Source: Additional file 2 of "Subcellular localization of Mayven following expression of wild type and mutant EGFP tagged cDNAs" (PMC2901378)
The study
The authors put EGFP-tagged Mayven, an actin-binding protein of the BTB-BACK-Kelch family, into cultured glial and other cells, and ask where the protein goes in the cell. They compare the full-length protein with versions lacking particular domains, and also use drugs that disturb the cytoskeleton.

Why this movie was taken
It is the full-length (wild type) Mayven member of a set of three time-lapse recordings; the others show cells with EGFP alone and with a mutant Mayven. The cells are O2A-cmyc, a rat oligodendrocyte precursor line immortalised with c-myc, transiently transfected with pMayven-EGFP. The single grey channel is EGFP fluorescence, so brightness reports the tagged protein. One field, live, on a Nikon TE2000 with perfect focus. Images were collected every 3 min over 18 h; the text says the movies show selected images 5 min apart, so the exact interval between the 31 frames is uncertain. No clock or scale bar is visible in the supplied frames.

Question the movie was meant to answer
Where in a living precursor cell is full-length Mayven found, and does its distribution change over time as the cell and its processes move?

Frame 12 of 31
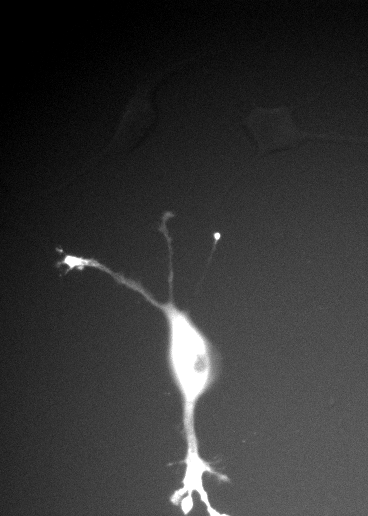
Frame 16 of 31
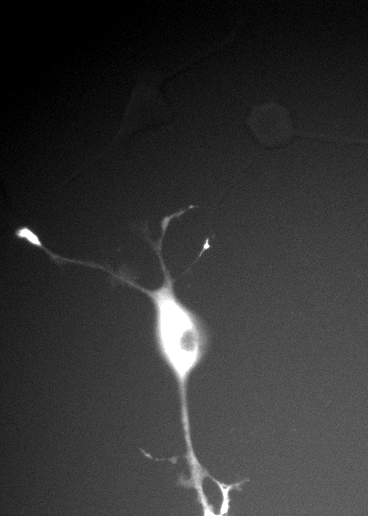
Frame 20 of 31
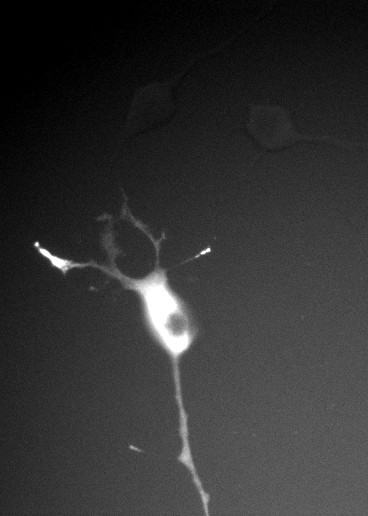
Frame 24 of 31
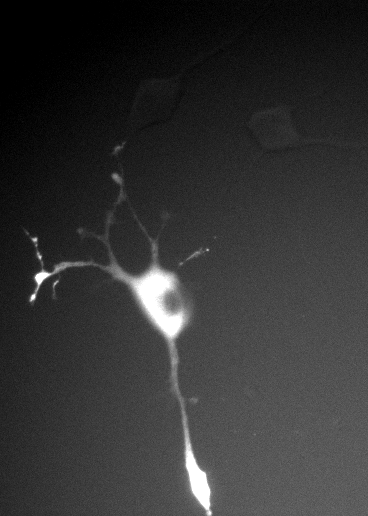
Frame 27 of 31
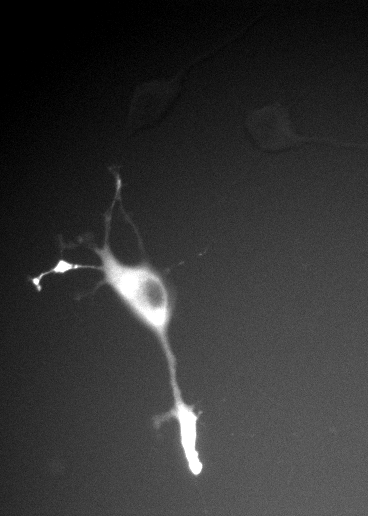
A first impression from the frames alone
Twice, a dim fan marks the shaft site where a Mayven-rich mass later arrives and branches. Seen: a dim spiky fan occupies the shaft in frames 9-10, a bright mass enters in 11, and a bright branch point stands there in 12-13. A fan forms in 26-27, the retracted rod reaches it, and by 28 the rod has divided into branches, one of which becomes a bright club by 31. Inference: the fan may be a pre-made outlet with its own actin and adhesion that captures incoming cytoplasm, so a retraction is recycled into a new process. Two episodes in one cell could be coincidence, and label transfer is inferred from reciprocal brightness.

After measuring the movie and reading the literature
Side ruffles sit where a process later forks
In one glial precursor cell, faint ruffles appeared on a long extension shortly before bright material reached the same stretch and forked, in two of two episodes there, but in both the branch that lasted grew mainly on the side with the weaker ruffle, so the idea that the ruffle is a ready-made outlet is not supported.

The tests that the capture idea needs came out against it or could not be run. It predicts that the branch grows from the fan; in 2 of 2 episodes the lasting branch grew on the side with the weaker fan. It predicts that masses stop at fans; of 4 bright forks examined, 2 had no visible fan beforehand. It needs proof that retracted material enters the branch; there is no photoconversion, and the signal is clipped.

The cell is a precursor of the myelin-making lineage carrying EGFP-tagged Mayven. What is seen stands: in frames 9-10 faint protrusions spread from the trailing shaft at rows 464-482, in frame 11 bright material fills the shaft from row 461 down, and by frame 12 a bright branch stands there. In frame 26 a fan lies at rows 400-423, above the rod; in frame 27 the rod has reached it, and in frame 28 there are three bright arms. The fans are well above noise, and control rows beside the first fan are nearly empty.

The sides do not match. Before the first mass arrived the fan measured 4,455 on the left and 986 on the right; two frames later the right held 58,633 and the left 7,325. Before the second, right exceeded left, 11,642 to 2,112; the right branch filled but was beads by frame 31, while the left became the club. On the left process, a club stopped about 50 pixels short of a large fan, which stayed dim; it may instead have stopped at an older fork remnant.

Nor is re-use of the rod shown. As it dims, the shaft toward the cell body thickens almost fourfold and signal below it rises from 207k to 303k, so supply from the cell body is likely too. Chance overlap of sites is not excluded: 0.05-0.15, computed after the fact.

With EGFP alone, bright masses also move along a shaft, without branching before they leave view. Mutant cells have no long processes.

The passages read and all nine figures do not show this sequence. The nearest known work finds actin blobs, some from retracting dendrites, stalling where branches emerge; shaft lamellipodia are known, often short-lived, precursors. What remains new is a small, one-cell case: an active stretch of shaft marks the place of a coming fork, but not its direction.

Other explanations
1. Fan is an adhesive outlet that captures the retracting mass (first reader), about 8%. For: site match 2 of 2; right fan of episode 2 precedes arrival and fills in f28-29; rod dims as branches fill. Against: side mismatch 2 of 2; right branch of episode 2 is beads by f31; left process club moved from centroid x=15 (f19) to 55 (f20) and stayed at 47-59 through f24, while the large fan base was at about x=103-123, some 50 px nearer the soma, and stayed dim. Caveat that helps it: a dim nub, left over from the f13-14 fork, lay near the club's stopping place in f14-17, so the club may have stopped at an older site.
2. Supply from the soma as well as the rod, about 50%, compatible with the others. For: shaft cross-section above the node 589 (f26), 832, 1,643, 1,492, 2,121, 2,233 (f31); total below it 207k (f26) to 303k (f30); over f27-30 the rod box loses about 58k and the left branch gains about 145k. Soma signal falls 398k to 368k (f26-29). Against: soma signal rises to 424k by f31; total below falls to 278k in f31; clipping, and rod outside the field before f27, so there is no closed balance.
3. Chance overlap of site, about 15%. Fans cover 26% and 37% of tested shaft with +-5 px (joint 0.096); 0.052 with 0 px, 0.151 with +-10 px. Post hoc, and two events.
4. Actin waves or blobs stalling at the site, about 10%; untestable here.
5. Imaging artefact, under 3%.

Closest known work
Nearest, PMC6168249 (opened), Actin blobs prefigure dendrite branching sites: moving F-actin blobs stall where branches emerge; 54.5% (n=44) arrive retrogradely, and blobs from neighbouring retracting dendrites contribute to new branches. Same: material arriving, including from retraction, then branching. Differs: fly dendrites, F-actin label, the blob marks the site and not a pre-existing fan. Of stalled blobs only 24% (n=49) led to branching.
PMC8714070 (opened), Precursor types predict the stability of neuronal branches: shaft lamellipodia are known precursors whose branches often collapse ('trial-and-error'). Same: fan then branch, some lost. Differs: mouse neurons, no arriving mass.
PMC3648797 (opened): oligodendrocyte precursors swell before soma movement; passages read have nothing on branching.
PMC4805541, PMC5741660 (not opened; search abstracts): actin waves travel along neurites from soma to tip.
What is left as new: only the sequence shaft ruffle, arriving swelling, fork in one O2A-cmyc cell, 2 episodes. No printed case in this cell type was found in 10 searches of open papers, which is not proof of absence.

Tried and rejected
Side test, run last: came out against the outlet idea, 2 of 2. Its axis tracker follows the left branch in f30-31 of episode 2, so those frames were taken from the fixed boxes. Left-process test: club stopped about 50 px from the fan. Mass balance: cannot be closed. Coincidence estimate: post hoc, 0.05-0.15. Drift registration gave false 15 px jumps and was dropped. The automatic fan map also flags halos around bright masses and soma edges. Tests that could not be run: photoconversion, actin or adhesion label, counts over many cells.

